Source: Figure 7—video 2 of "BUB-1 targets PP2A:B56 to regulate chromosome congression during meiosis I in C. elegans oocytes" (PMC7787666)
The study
The authors film meiosis I in fertilised oocytes dissected from C. elegans, and ask what PP2A does there and what determines where its regulatory subunits are found.

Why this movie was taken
It compares one B56-type regulatory subunit of PP2A, PPTR-2, in oocytes with normal or mutated BUB-1. Four rows, one oocyte each, top to bottom: wild type; L282A,V285A (changes in a short LxxIxE motif, a type of sequence that can bind B56 subunits); K718R,D847N (changes in the kinase domain); and all four changes together. Columns: PPTR-2::GFP (grey), mCherry::histone marking chromosomes (grey), and merge (GFP green, histone magenta). Spinning-disk confocal, maximum-intensity projections, despeckled. Printed time is in seconds relative to metaphase I (time 0, the frame before chromosome separation was detected), from −40 to 240 s. Scale bar 10 µm.

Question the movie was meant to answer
Where is PPTR-2 in the oocyte over time, how strong is its signal, and do these differ between the four genotypes?

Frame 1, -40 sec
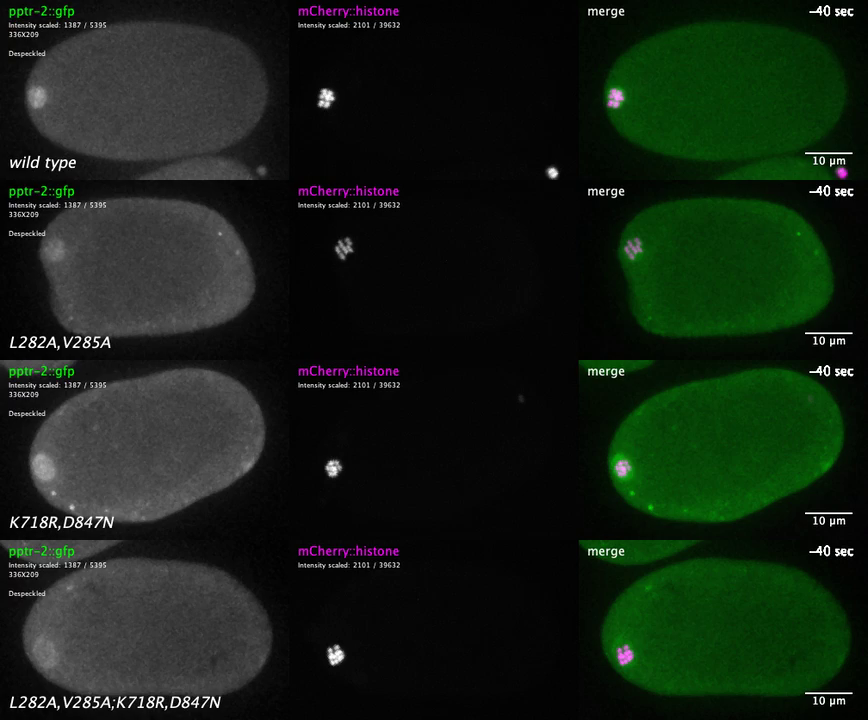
Each fertilised oocyte is in meiosis I, just before it separates its homologous chromosomes. A small spindle without centrosomes holds six bivalents close to the cortex at one end of the cell, where half the chromosomes will later be discarded in a polar body. From other work, cup-shaped kinetochores coat the bivalents and a ring complex lies between the homologs; BUB-1 is found at both (PMC6679583). PP2A opposes the kinases that drive division, and its B56 subunits steer it to substrates, often by docking on LxxIxE motifs. The experiment asks whether BUB-1's motif, its kinase domain or both bring PPTR-2 to the chromosomes.

At −40 s all four oocytes have compact, unseparated bivalents, seen as clusters or, in L282A,V285A, as parallel bars. Wild-type PPTR-2 is spread through the cytoplasm but about 2.5 times brighter over the chromosomes. L282A,V285A reaches only about 1.8 times, yet its signal is nearly as closely confined to the chromosomes, so some docking probably survives. K718R,D847N is almost as bright as wild type, but its PPTR-2 also spills into the surrounding spindle region. The quadruple mutant has only a broad, spindle-sized haze, slightly dimmer at the centre where the chromosomes lie. This suggests that the motif sets how much PPTR-2 reaches chromosomes, while the kinase domain helps keep it there rather than across the spindle. With one oocyte per genotype, this is provisional.

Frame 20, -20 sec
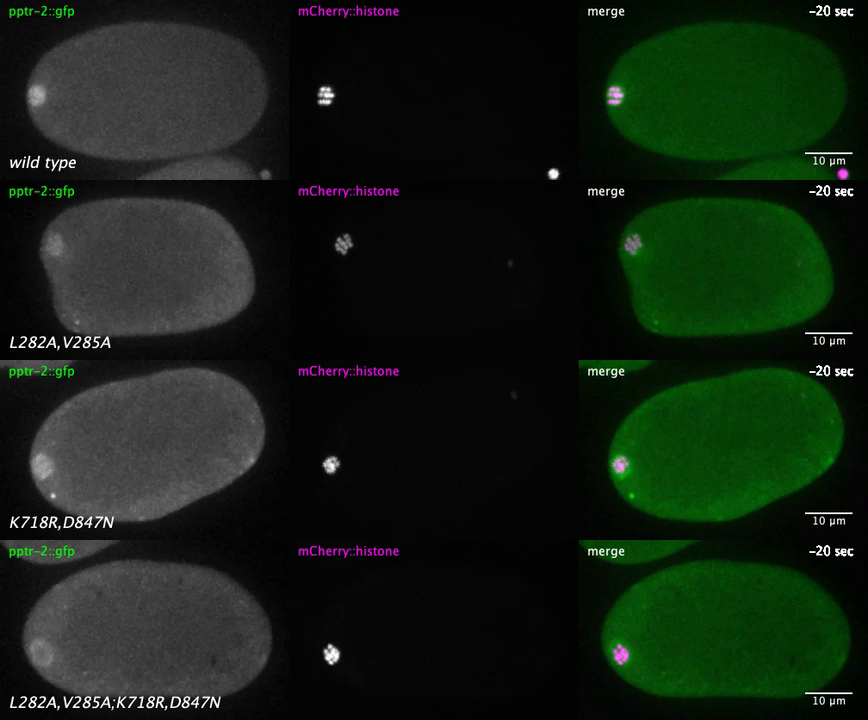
The oocytes are still holding homologs together while the bivalents settle on the spindle. In wild type, the chromosomes have gone from a loose cluster to a neat stack of parallel bars pointing toward the nearby cortex, probably through a mix of bivalent movement and spindle rotation. No oocyte shows separation, so PPTR-2 can still be compared before anaphase.

Wild-type PPTR-2 stays concentrated over this compact chromosome group, about 2.7 times the cytoplasm. K718R,D847N keeps a patchy signal nearly as strong, plus a wider spindle-region halo. In the quadruple mutant, weak PPTR-2 forms a clearer pale rim around a dimmer centre where the chromosomes lie, as expected if a peripheral pool persists but chromosomal docking is lost. L282A,V285A is just as weak overall, but its PPTR-2 is brightest over the chromosomes and falls off at their edge, so residual docking is likely. The differences persist across 20 s of chromosome movement. They fit the motif as the main source of chromosomal PPTR-2, with the kinase domain needed for what remains when the motif is lost.

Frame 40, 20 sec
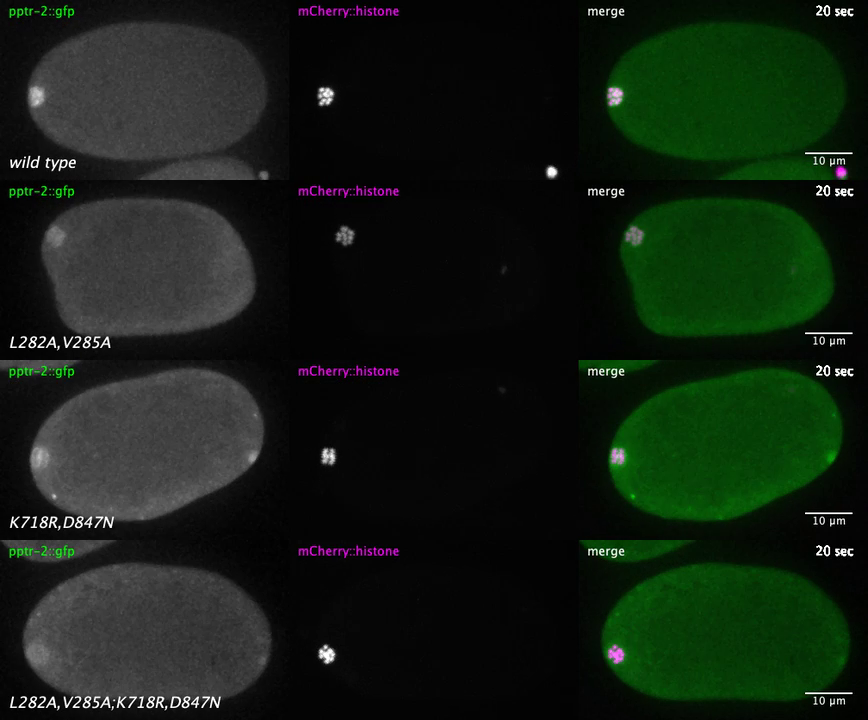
The oocytes are at the turn from metaphase I to anaphase, when separase is expected to cut the cohesin joining homologs, but they have barely begun to pull homologs apart. K718R,D847N's cluster now shows two parallel rows, one nearer the cortex. They are only about 1.4 µm apart, hardly more than the 1.2 µm between the two lobes of an intact wild-type bivalent, so much of this change is probably the spindle turning side-on. Wild-type bars show as paired dots at that same spacing, so separation is not yet clear there. L282A,V285A has turned into a rosette and the quadruple mutant stays compact; spindle tilt could hide an early gap in both.

Wild-type PPTR-2 brightens over the chromosomes, to about 3.3 times the cytoplasm, so the approach to anaphase adds PPTR-2 rather than releasing it. In K718R,D847N the side-on view resolves it into bands, the brightest lying between the rows, where ring-derived material should be, and fainter ones on the outer faces, where kinetochores should be. L282A,V285A keeps a weak signal confined to its chromosomes, strengthening the case for residual docking. The quadruple mutant's rim has blurred into a broad haze, without chromosomal focus. The motif thus matters most for amount, and kinase-domain changes remove what remains.

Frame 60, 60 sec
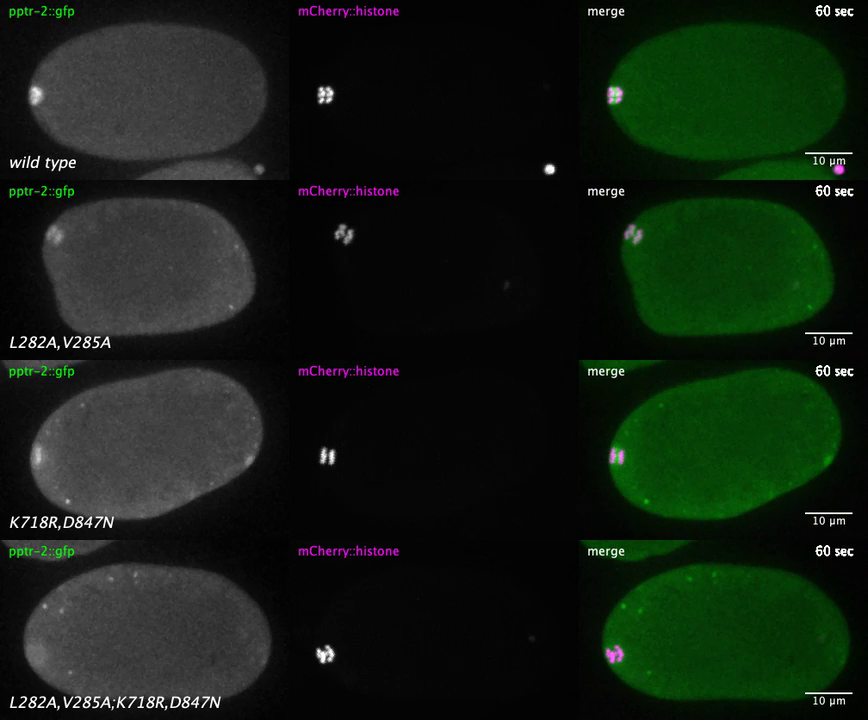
All four oocytes are now pulling homologs apart. Wild type has two short rows of chromosomes, K718R,D847N has two clean parallel plates with a wider gap, and L282A,V285A's rosette has opened into two oblique groups. The quadruple mutant is splitting more irregularly. The compact or rosette views at 20 s therefore probably hid an early or tilted anaphase, and losing much of the motif-dependent PPTR-2 does not block the start of separation here.

As homologs part, wild-type PPTR-2 keeps accumulating, to about four times the cytoplasm, brightest over the gap and the inner row. K718R,D847N's signal narrows into a bright band centred in the gap. This fits PPTR-2 staying with ring-derived material in the forming central spindle, where other work shows microtubules pushing chromosomes apart (PMC5684144). L282A,V285A also brightens slightly, but over the two chromosome groups rather than between them, so the motif seems especially important for the central pool. The quadruple mutant keeps a haze that ignores the chromosomes. More PPTR-2 puncta appear near the cortex in the mutants, away from chromosomes; their identity is unclear.

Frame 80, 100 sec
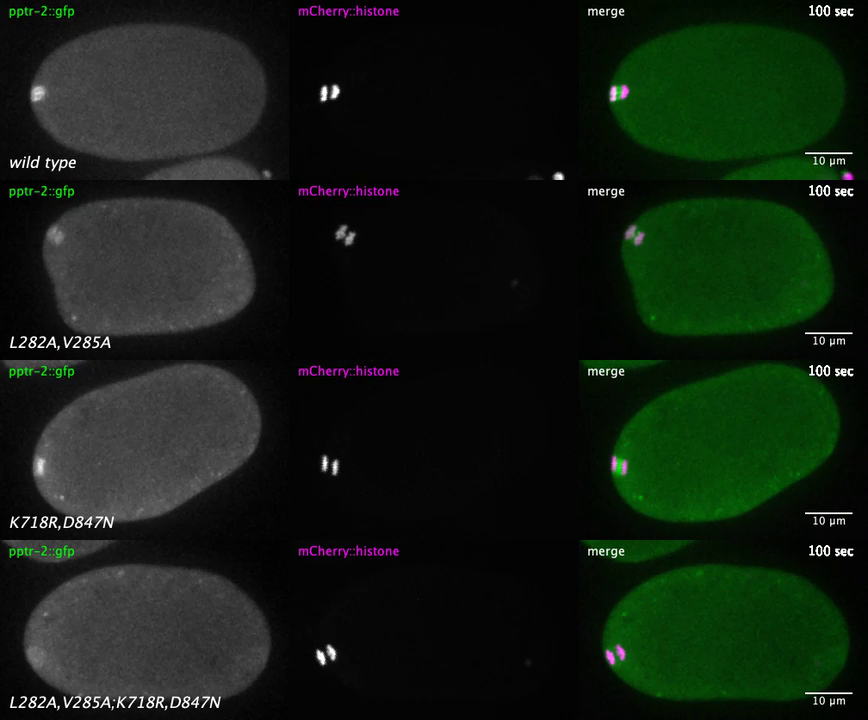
All four oocytes are in mid-anaphase, and their chromosomes have gathered into two compact plates just over 2 µm apart. The quadruple mutant's irregular split at 60 s has resolved into two tilted plates, so it was probably a slightly later or obliquely viewed stage, not failed segregation. Segregation up to this point therefore does not visibly depend on motif-directed PPTR-2, though errors or later defects would not show here.

As the plates part, K718R,D847N's PPTR-2 reaches its brightest and fills the widening gap as a block, supporting a pool left in the central spindle rather than carried away with the chromosomes. Other work shows BUB-1 itself leaving kinetochores for ring-derived rods there in early anaphase (PMC6679583). Wild-type PPTR-2 peaked near 80 s and is now slightly dimmer, lying in the gap and partly over the cortical-side plate, perhaps because release has begun. L282A,V285A has weak signal on each plate and no central block, so what docks without the motif probably sits at chromosomes or their kinetochore remnants. The quadruple mutant keeps an unchanged haze. Cortical puncta appear and vanish between time points, so they are probably mobile or short-lived rather than stable docking sites.

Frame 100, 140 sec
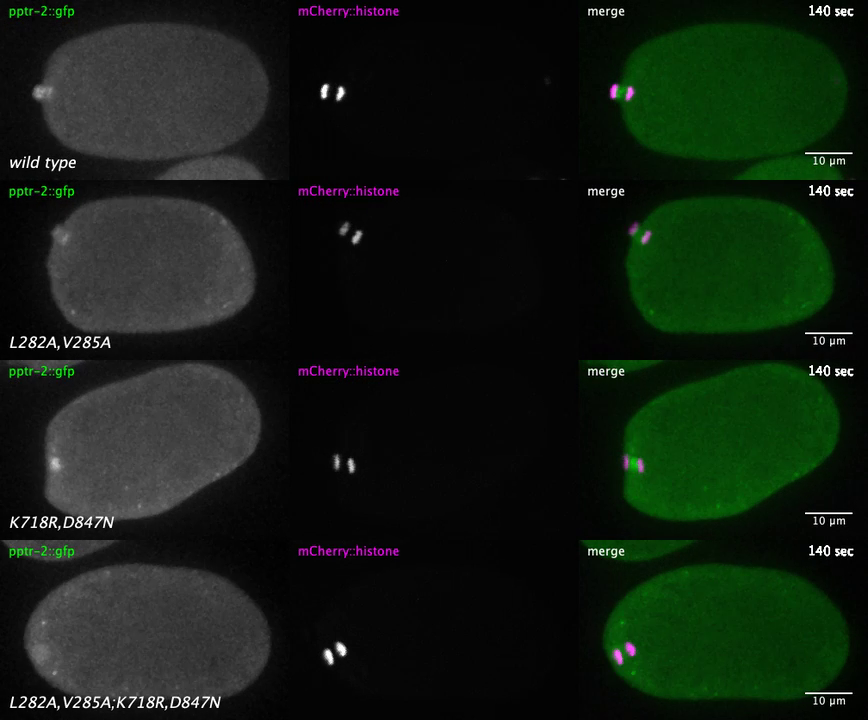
The oocytes are in late anaphase I, and the cortex is starting to set the outer chromosomes apart for discard. The plates have moved from just over 2 to 3.0–3.4 µm apart, at broadly similar rates in all four genotypes, so segregation still does not visibly depend on motif-directed PPTR-2. In wild type and L282A,V285A, the surrounding cortex has drawn inward, leaving the outer plate in a small bud. K718R,D847N has a flattened pole, while the quadruple mutant remains rounded. Actomyosin contraction around the spindle probably drives this; the quadruple mutant may simply be later or differently oriented.

PPTR-2 is leaving the central spindle or being diluted there. In K718R,D847N the bright block has shrunk to a smaller, dimmer patch between the plates, and in wild type a fading patch spans the gap from bud to inner plate. Since the fading occurs in both, it probably reflects normal exit from meiosis I; other work shows BUB-1 becoming diffuse and leaving the spindle at about this spacing (PMC6679583). L282A,V285A's weak signal is now uneven: it is clearest at the inner plate and dim in the bud, so its residual chromosomal pool is fading too. The quadruple mutant keeps its rounded haze around the spindle.

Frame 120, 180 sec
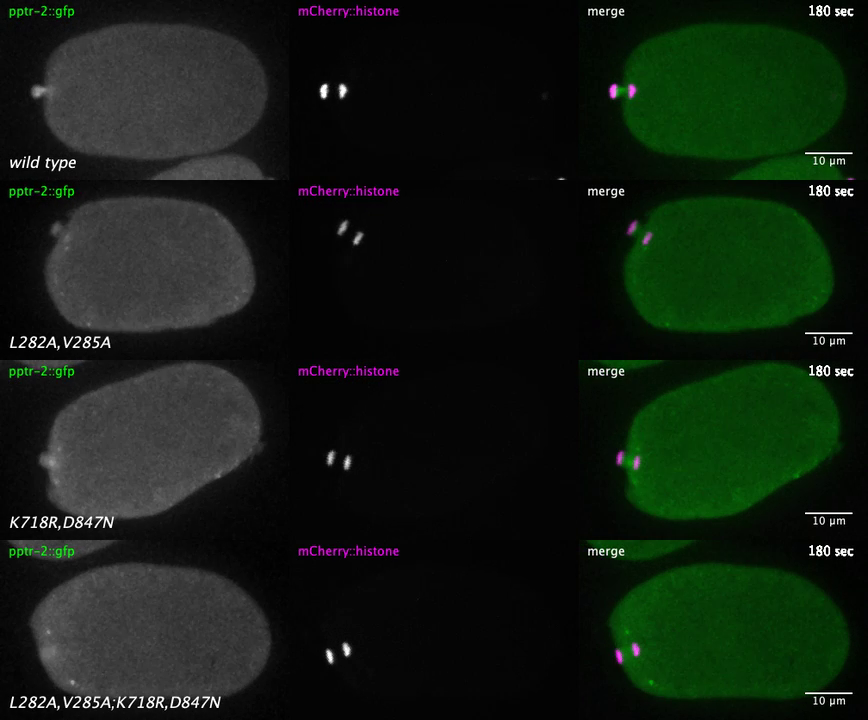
The oocytes are moving from chromosome separation to polar body extrusion, with the cortex closing in between the two plates. In wild type, the outer plate sits in a knob joined to the oocyte by a narrow neck, and the inner plate stays inside. L282A,V285A keeps a similar bud. K718R,D847N was still flat at 160 s, then pushed out a bud within 20 s as both plates shifted outward, so its earlier flat pole was probably a delay. The quadruple mutant's pole has become angular without a clear bud. Plate spacing approaches 4 µm in all four, probably as the central spindle elongates.

The focused PPTR-2 pool is dispersing: K718R,D847N's bright patch dims through 160 s and is now a diffuse glow in the bud and its neck. Wild-type PPTR-2 remains enriched in the knob, perhaps as spindle remnant or trapped cytoplasm. L282A,V285A's bud is weaker, and the quadruple mutant has only a faint haze. As PPTR-2 disperses, the genotypes differ less.

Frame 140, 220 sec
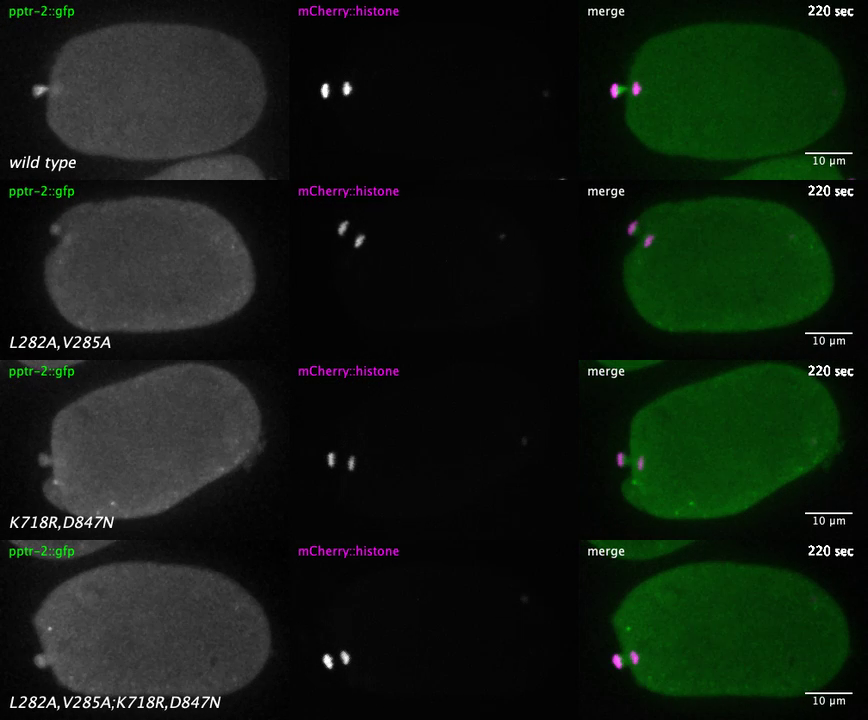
The oocytes are finishing the push that sets the outer chromosomes aside, and the quadruple mutant has caught up. By 200 s its angular pole has everted into a bud, carrying the outer plate outward and swinging the pair toward perpendicular to the cortex. Its missing bud was therefore a delay, and extrusion can begin without motif-directed PPTR-2. Plate spacing grows to roughly 4.5 µm in the others but stays near 4 µm here. Beside its bud, K718R,D847N grows a second, chromosome-free bulge, probably a bleb where contracting cortex squeezes cytoplasm through a weak spot.

Wild-type PPTR-2 brightens again from its low at 160–180 s and condenses into a wedge between the outer plate and neck, probably on compacted central-spindle remnant. BUB-1 has been reported lost from the spindle before this spacing (PMC6679583), so this late pool may be held by something else. The quadruple mutant's bud carries its even haze along, while the L282A,V285A and K718R,D847N buds are dimmer still. This qualifies my remark that genotypes converge, though timing may contribute.

Far from the spindle, a faint histone spot shows in all four. Each spot has come and gone at earlier times, so this is probably sperm chromatin drifting through the imaged depth.

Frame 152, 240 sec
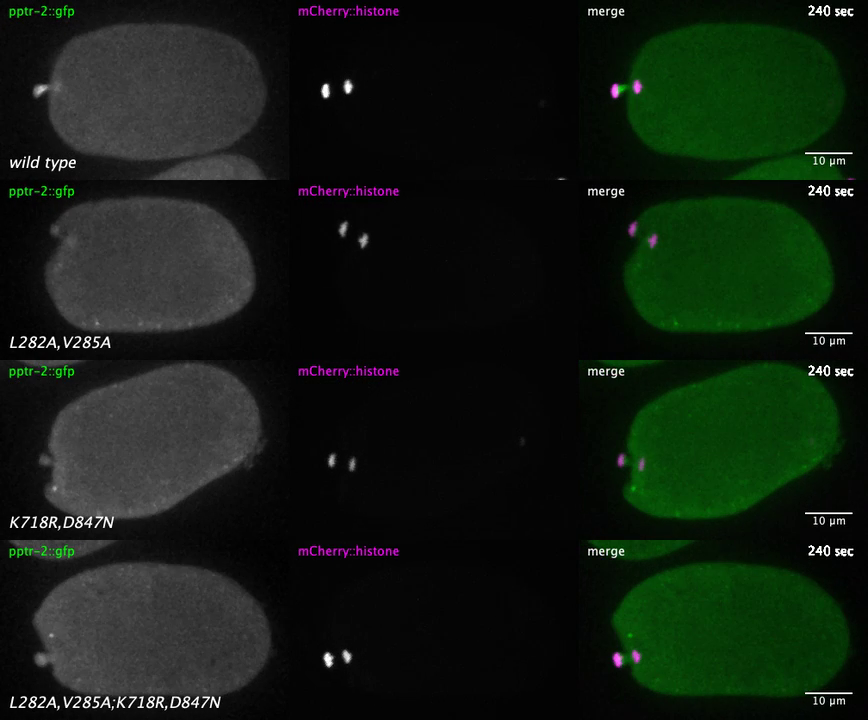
The oocytes have nearly stopped separating their chromosomes and are holding the outer set in a bud. Spacing grows little, to nearly 5 µm in wild type and in L282A,V285A, where the inner plate shifts inward, and is about 4 µm in the quadruple mutant. None has clearly cut its polar body free. K718R,D847N's second bulge broadens and merges into the adjoining cortex, as a bleb would when its cortex reassembles and contracts.

Wild-type PPTR-2 still forms a wedge in the neck and is brighter than 20 s before, so this late pool is still growing. The quadruple mutant's bud holds a moderate, even signal about twice the cytoplasm, while the L282A,V285A and K718R,D847N buds are weak. Across the movie, the motif mattered most for the amount of chromosomal and central-spindle PPTR-2. The kinase-domain changes spared the central pool but spread early PPTR-2 across the spindle region and, combined with the motif changes, abolished clear chromosomal docking. The late wedge was missing from all three mutants, but one oocyte each cannot show whether genotype explains that.

The distant histone spot is now lost in L282A,V285A and the quadruple mutant, as expected if it moves in and out of the imaged depth.

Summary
Each oocyte uses a small acentrosomal spindle to split six bivalents and push half the chromosomes into a polar body. PP2A counters the kinases driving this, and B56 subunits such as PPTR-2 direct it to its targets. From −40 to 0 s, wild-type PPTR-2 sat on the bivalents at two and a half to three times the cytoplasm; it kept accumulating to about four times near 80 s. Homologs separated between about 20 and 60 s, and all four oocytes had two compact plates just over 2 µm apart by 100 s. PPTR-2 was then concentrated between the plates in wild type and K718R,D847N, probably on ring-derived material in the central spindle, and this pool was fading by 140 s. The cortex formed buds by 140 s in wild type and L282A,V285A, by 180 s in K718R,D847N and by 200 s in the quadruple mutant. Plate spacing reached about 4–5 µm by 240 s, with no polar body clearly cut free. Wild type alone rebuilt a bright late PPTR-2 wedge in the neck.

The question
PPTR-2 is cytoplasmic in all four oocytes and enriched around the spindle. In wild type it is tightly chromosomal before anaphase, brightest from 60 to 100 s as it moves between the plates, then in the bud and neck (180–240 s). K718R,D847N has nearly as much early on and a clear central block, but its PPTR-2 also spreads into the surrounding spindle, and it lacks the late neck pool. L282A,V285A is weak (about 1.8 times the cytoplasm before anaphase) but remains confined to chromosomes, follows the plates, and forms no central block. The quadruple mutant has a broad haze or rim, dimmer over the chromosomes, that changes little until it enters the bud. The motif is therefore the main requirement for amount and for the central pool, while the kinase-domain region is needed for the residual chromosomal signal and for keeping PPTR-2 off the wider spindle. Cortical puncta were seen only in the mutants here, but occur in a wild-type oocyte of a companion movie, so they are probably not a genotype effect. The movie answers location clearly but strength only partly: there is one oocyte per genotype, and BUB-1 itself is not labelled, so lower BUB-1 levels could contribute.

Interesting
1. Chromosomes separated at similar rates (about 0.02 µm/s from 100 to 180 s) despite weak PPTR-2. The related subunit PPTR-1 is an unlikely local substitute: in a companion movie it too fails to gather on chromosomes or between the plates in L282A,V285A. Anaphase movement may need little of either, while accuracy needs more: another L282A,V285A oocyte of this study leaves a chromosome lagging, and BUB-1 depletion gives lagging chromosomes without stopping segregation (PMC5684144). Confidence is moderate for the similar rates and low for accuracy. Test: score rates and lagging in many oocytes, and deplete both B56 subunits at anaphase onset.

2. Buds appeared later in both oocytes with kinase-domain changes. The BUB-1 kinase domain recruits HCP-1 and CLS-2 independently of kinase activity (PMC10005782), and CLS-2 influences contractile ring assembly (PMC7571700), so a CLS-2 effect is possible. Confidence is low, since spindle orientation also affects when a bud is seen. The missing neck PPTR-2 is weaker evidence still, because another wild-type oocyte has only a dim bud at 180 s. Test: film CLS-2, myosin and membrane in many oocytes, scoring bud timing against spindle angle.

3. Both oocytes with kinase-domain changes had a wider PPTR-2 halo around the chromosomes. The PP2A scaffold PAA-1 shows a similar rim around an empty centre in a quadruple-mutant oocyte. PPTR-2 that cannot dock on chromosomes might spread to a spindle-associated pool, or the changes might alter spindle structure. L282A,V285A argues against simple spill-over, since it loses chromosomal PPTR-2 without a wide halo. Confidence is moderate for the pattern, low for its cause. Test: image PPTR-2 with tubulin and labelled BUB-1, comparing K718R,D847N with a kinase-domain deletion.

